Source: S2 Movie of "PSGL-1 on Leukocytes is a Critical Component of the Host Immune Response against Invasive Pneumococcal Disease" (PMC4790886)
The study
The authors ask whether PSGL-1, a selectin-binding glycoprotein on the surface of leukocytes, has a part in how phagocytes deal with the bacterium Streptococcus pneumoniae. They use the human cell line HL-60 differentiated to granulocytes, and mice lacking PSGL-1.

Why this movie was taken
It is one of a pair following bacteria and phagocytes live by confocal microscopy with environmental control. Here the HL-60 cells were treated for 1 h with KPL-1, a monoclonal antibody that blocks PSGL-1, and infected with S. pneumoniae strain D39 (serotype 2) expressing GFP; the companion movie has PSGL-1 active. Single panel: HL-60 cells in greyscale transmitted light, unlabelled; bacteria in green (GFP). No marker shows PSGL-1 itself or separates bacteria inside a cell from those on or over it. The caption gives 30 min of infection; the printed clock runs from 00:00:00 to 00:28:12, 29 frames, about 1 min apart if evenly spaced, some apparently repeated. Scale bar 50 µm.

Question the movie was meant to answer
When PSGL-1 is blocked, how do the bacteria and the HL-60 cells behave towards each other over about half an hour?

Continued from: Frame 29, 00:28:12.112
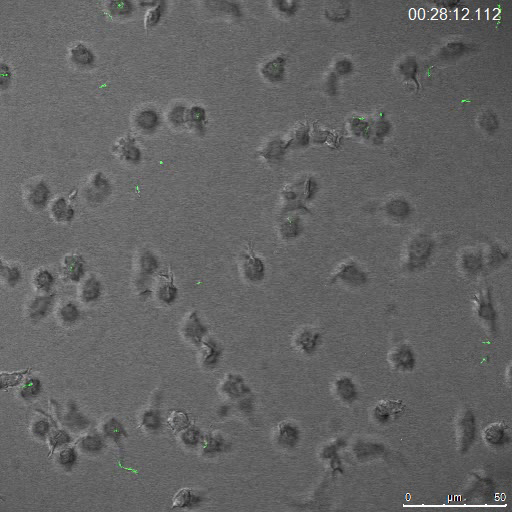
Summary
Differentiated HL-60 cells crawl and reshape by what is probably actin-driven protrusion and contraction. These movements bring them onto pneumococcal chains, which neither swim nor divide fast enough to explain the changes seen. At 0 min almost no bacteria were in view. By 7 min many GFP chains had drifted or settled in, and several cells held chains curled within their outlines, one of them nearly filled. From 10 to 14 min loads moved, folded and reopened with their cells, so bacteria were firmly bound or enclosed. At 13–16 min one cell extended a thin process toward a chain that had lain still for 9 min, drew it about 10 µm and then closed over it. From 13 to 20 min free bacteria in view fell about nine-fold, while about a third of cells still showed GFP at 20 min. The most loaded cell lost its signal at 22 min, showed a cap at 23 min and lost it again at 25 min. By 28 min about one cell in twenty showed clear GFP. The optical section rose off the substrate during the movie: fixed specks blurred from about 10 min and cell centres turned from bright to dark. The late decline is therefore not evidence of clearance.

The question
The movie answers this partly. With PSGL-1 blocked, HL-60 cells still adhere, crawl, meet bacteria and hold some of them. The clearest evidence is the cell spreading over the looped chain at 4–5 min, the curled loads at 7 min, loads moving with cells at 11–14 min and the reeled-in chain at 13–16 min. Many contacts do not last. A smooth rounded cell that never moved also kept bacteria on its margin from 10 to 23 min, so binding alone is not phagocytosis. In the companion movie with PSGL-1 active, automatic outlines show a similar share of GFP-bearing cells at 10 min (about 21%, against 28% here), but more at 20 min (52% against 33%) and 28 min (43% against 5%), and many more heavily loaded cells at 20 min (15 against 1). Focus drifted the same way there, so focus drift alone need not empty the field. This fits weaker gathering under blockade. However, the companion had far more bacteria in view at the start and from 10 min on, and each condition is one field, so the difference cannot be assigned to PSGL-1 from these movies alone. Neither movie separates ingestion from surface binding, shows killing or confirms complete blockade.

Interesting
1. Long chains seem to be captured by folding. Chains curled into cell-sized coils at 5–7 min, while straight ones on the three-cell group persisted to 14 min. Length or anchorage may slow uptake, but other work cited in a study that used D39 and differentiated HL-60 cells found equal numbers of pneumococci per phagocyte for long- and short-chain variants (PMC3160309). Confidence is low to moderate; compare mechanically separated cocci, with outside-only antibody staining.

2. A thin process can fetch a settled chain. Macrophage filopodia elsewhere hold surface-bound E. coli, but pulling alone did not lift them; a sheet of membrane had to push underneath (PMC3791455). Here the cell body followed the process, which would fit. I am fairly confident of the movement but not of the bond; image actin at shorter intervals with and without KPL-1.

3. Loading is very uneven. One cell held a dense mass from 7 to 20 min while neighbours held one chain or none. Differences in maturation, residual PSGL-1 or chance encounters could explain it; measure CD11b, Fc-receptor and KPL-1 staining per cell against bacterial load.

4. Cells formed files at 19–20 min and again at 28 min. Neutrophils elsewhere gather through leukotriene B4 (PMC7372224), but random collisions could also align them. Confidence is low; repeat with and without bacteria and with an LTB4-receptor blocker.

